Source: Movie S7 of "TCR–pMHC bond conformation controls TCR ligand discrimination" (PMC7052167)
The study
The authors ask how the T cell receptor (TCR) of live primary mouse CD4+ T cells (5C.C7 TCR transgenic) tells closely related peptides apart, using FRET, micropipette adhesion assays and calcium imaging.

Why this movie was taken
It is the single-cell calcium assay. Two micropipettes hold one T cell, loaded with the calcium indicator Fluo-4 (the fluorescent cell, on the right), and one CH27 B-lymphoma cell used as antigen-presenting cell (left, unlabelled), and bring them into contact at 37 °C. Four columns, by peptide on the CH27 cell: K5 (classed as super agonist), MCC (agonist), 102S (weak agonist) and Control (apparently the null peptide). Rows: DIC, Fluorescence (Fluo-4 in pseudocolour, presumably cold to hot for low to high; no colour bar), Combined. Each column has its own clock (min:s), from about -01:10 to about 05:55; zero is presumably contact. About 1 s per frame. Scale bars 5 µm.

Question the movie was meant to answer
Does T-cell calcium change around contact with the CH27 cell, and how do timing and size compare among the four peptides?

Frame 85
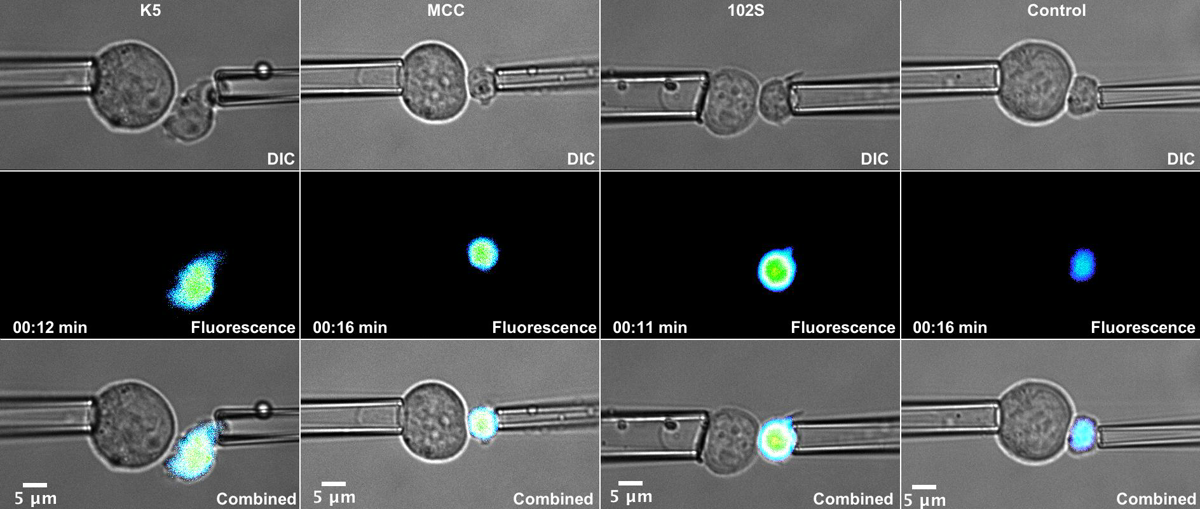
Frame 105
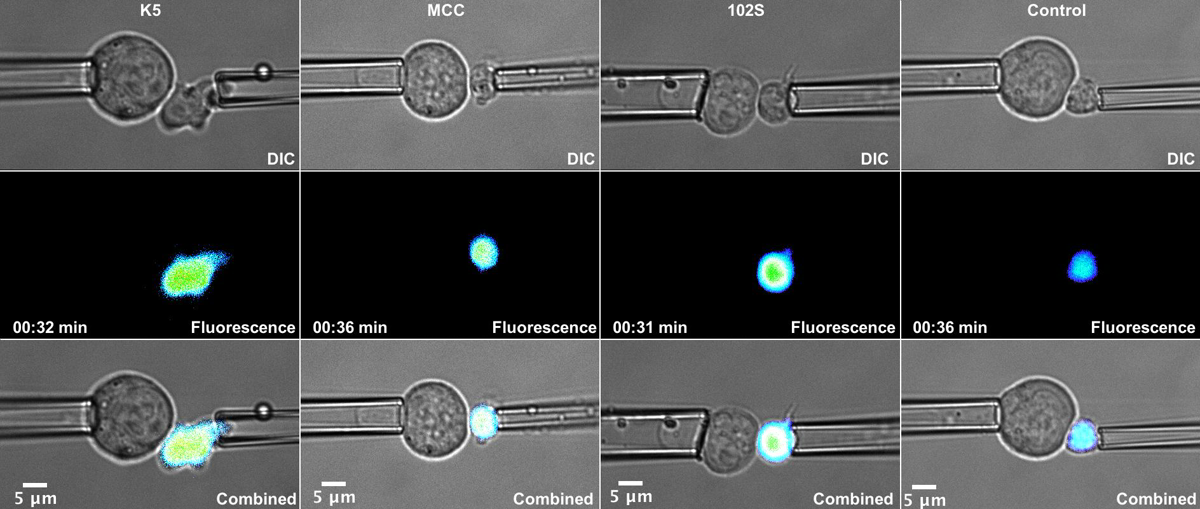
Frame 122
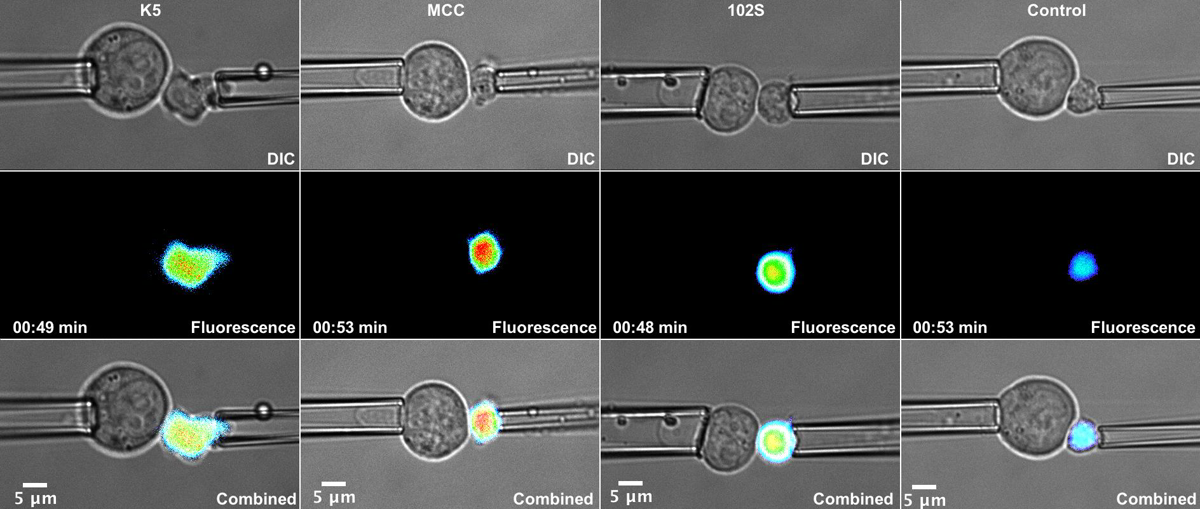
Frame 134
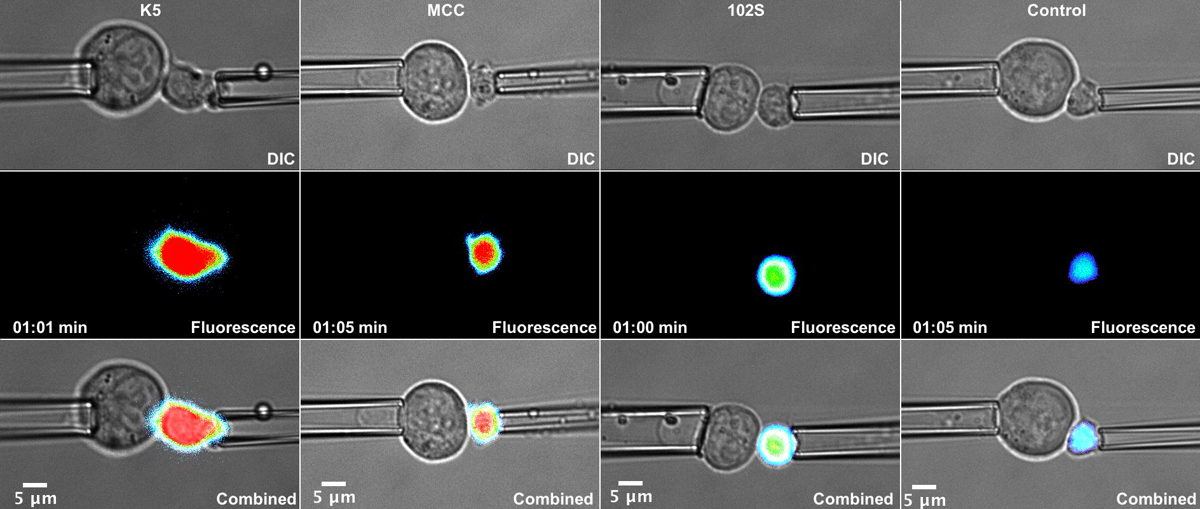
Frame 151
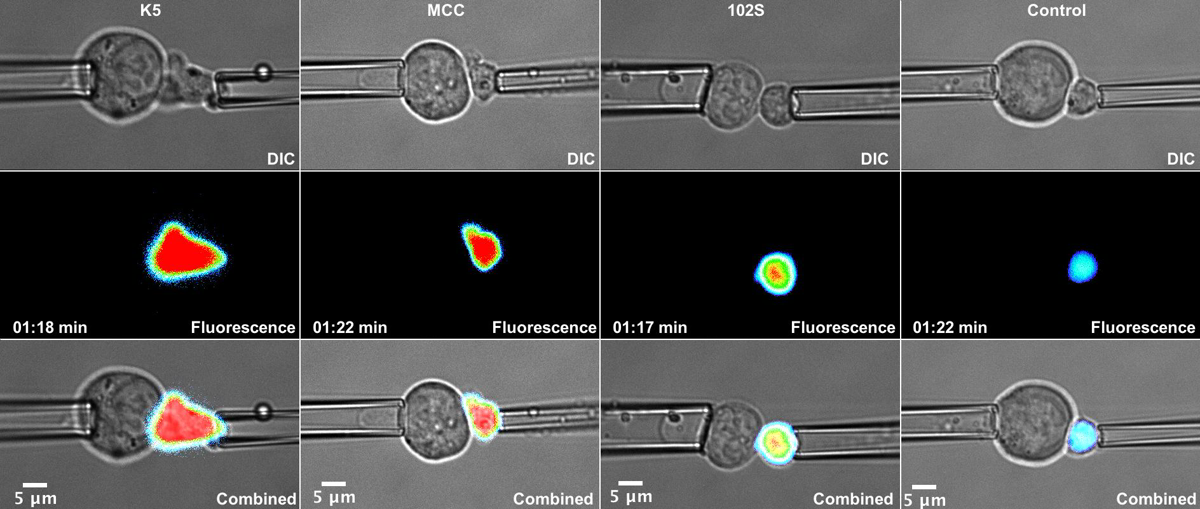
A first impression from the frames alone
The K5 cell swings into line with its partner as its main calcium surge begins. At first contact the K5 cell hangs off-axis as a crescent whose front points away from the CH27 cell. Between about 26 s and 61 s its body moves up beside the CH27 cell, the old free front is lost, and the cell lines up between the two pipettes. The steep surge at 48-53 s falls inside this swing. The cell therefore seems to abandon an existing polarity for an antigen-facing one, and the first weak rise was obtained through its flank. Other work shows that TCR signalling responds to force, so a pull or shear on the bond during the swing could help cause the surge (inference). The order could equally be reversed: calcium arresting the crawl and driving the swing.

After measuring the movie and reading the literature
T cell swings onto its partner before calcium surges
In the single K5 cell shown, an off-axis T cell brings its front onto the antigen-presenting cell within about ten seconds of contact and lines up with it while the partner turns too; the large calcium surge comes when about 80-90 % of the swing is done, but the MCC cell surges before it reorients, so a swing is not needed for a surge.

What cannot be tested comes first. There is one K5 cell, no force readout, no actin or myosin block and no record of suction, so any cause for the swing or the surge stays inference.

What is seen. The K5 T cell is a motile crescent gripped by its rear. Before contact it was already swinging the other way. It touches the CH27 cell by its flank, but its ruffled front curls round and lies on the partner by about 9-13 s. The first reader's swing is real in this cell (1 of 1 K5 cells; 1 of 3 antigen columns), but it starts near 5 s, not 26 s, and the front is brought onto the partner rather than simply lost.

Order. The axis turns fastest at 5-10 s. Calcium leaves its local baseline at 8 s, peaks weakly near 25 s, dips near 39 s and rises fastest at 50-51 s. By then 77 % (body angle) to 87 % (axis) of the swing is done. So the start of turning leads the surge. Which comes first at the outset, turning or the small rise, is not resolved, and the body's largest change in height (40-60 s) does overlap the surge.

What moves. The CH27 cell moves too. It was steady within about 3 deg before contact, began turning at 3-7 s and had turned 28 deg by 51 s. The left pipette steps back about 1.1 um at 9-12 s, after turning began, and may have helped; afterwards both pipettes are still. MCC, 102S and control CH27 cells turn 3 deg or less by about 50-57 s. Against my reading, the control CH27 cell later rolls 21 deg by 147 s with no calcium surge, so rolling alone does not prove that the T cell does the work. I put T-cell effort as main driver at about 0.55.

Does the swing matter for the surge? It is not needed: the MCC cell shows a similar hump, dip and surge while its centre moves under 1 px at 40-60 s, and reorients only afterwards. Whether force contributed in the K5 cell is untested. The control cell began round and on-axis, so it does not show that a swing needs antigen.

Source and literature. Fig. 5e shows the before and after positions without comment; Figs 4, 6 and 7 do not treat shape. Husson and colleagues reported that pipette-held T cells push on an anti-CD3 bead before calcium rises, with weak correlation. This is a modest single-cell example of that known kind, with a swing and a turning partner added.

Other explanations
Force or shear from the swing helps cause the surge. For: tangential-force literature; turning precedes the surge; vertical motion is fastest at 40-60 s, near the surge. Against: MCC has a similar hump, dip and surge (steepest near 42 s on its clock, red by about 53 s) with its centre moving under 1 px from 40 to 60 s, and reorients at 60-150 s. Its axis did creep by 12 deg (from a nearly round cell) at 20-60 s. Not excluded for K5; about 0.1.
Calcium drives the swing. Against: turning starts about 45 s before the surge and continues through the calcium dip. A weak early rise (8 s) lies too close to the start of turning (about 5 s) to order firmly, and the surge could end the swing; about 0.1.
Operator movement. For: 1.1 um step of the left pipette at 9-12 s overlaps the fast turn; the approach itself ends at about 0 s. Against: T-cell and CH27 turning are both under way by 5-7 s, and 60-80 % of the swing follows 12 s; about 0.1 as main cause, though it probably helped the early turn.
CH27 rolls or is drawn in by its own pipette and carries the T cell. For: the pair moves as one; the control CH27 rolls 21 deg late with no activated T cell. Against: no roll before contact, onset at contact; about 0.15.
Mask artefact of brightness: rejected (DIC).

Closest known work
Nearest: PMC3091878 (Husson 2011, opened passages). A pipette-held T cell meets an anti-CD3 bead with static pipettes; after 45 s it pushes, calcium rises a few tens of seconds after pushing begins (weak correlation, about 0.44), then it pulls. Same: mechanical activity precedes calcium in a pipette-held T cell. Left as new: an already polarised cell caught off-axis redirecting its front within about 10 s and swinging with a turning partner cell, in one cell.
PMC6154790 (review, opened passages): tangential force can trigger T cells and leading-edge motion is proposed to load the bond. Same idea as the reader's force claim; no such swing in the passages read.
PMC4549951 (opened passages): T-cell shape change on dendritic cells tracks calcium size. No pipette; sampling every 10 or 40 s; no turning in the passages read.
PMC2928276 (opened passages): TCR signals stop migration and remove the uropod. Antibody stimulus; no calcium timing in the passages read.
PMC5722315 (opened passages): cites Wei 1999 on polarity and sensitivity with an optical trap; Wei 1999 was not opened, so it is a lead only.
PMC4448150 (abstract only): killer T cells approach targets with actin-rich leading-edge projections.

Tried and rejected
Lag correlation of turn rate with calcium slope, 5-60 s: broad maximum of 0.63 at 0 to +3 s; two smooth humps in one cell, cannot decide cause, but it does not show a clear lead either way. Template tracking of the left pipette drifted onto the moving CH27 tongue and was replaced by a kymograph. CH27 rotation: the polar method recovered a synthetic 7 deg turn; K5 values around frames 50-68 in a check are unreliable (correlation down to 0.1; focus and pipette moving). 102S CH27 tracking failed in a check and was redone in a check. True contact width was not measured because fluorescence area grows with brightness. Absolute calcium is not recoverable because red saturates.

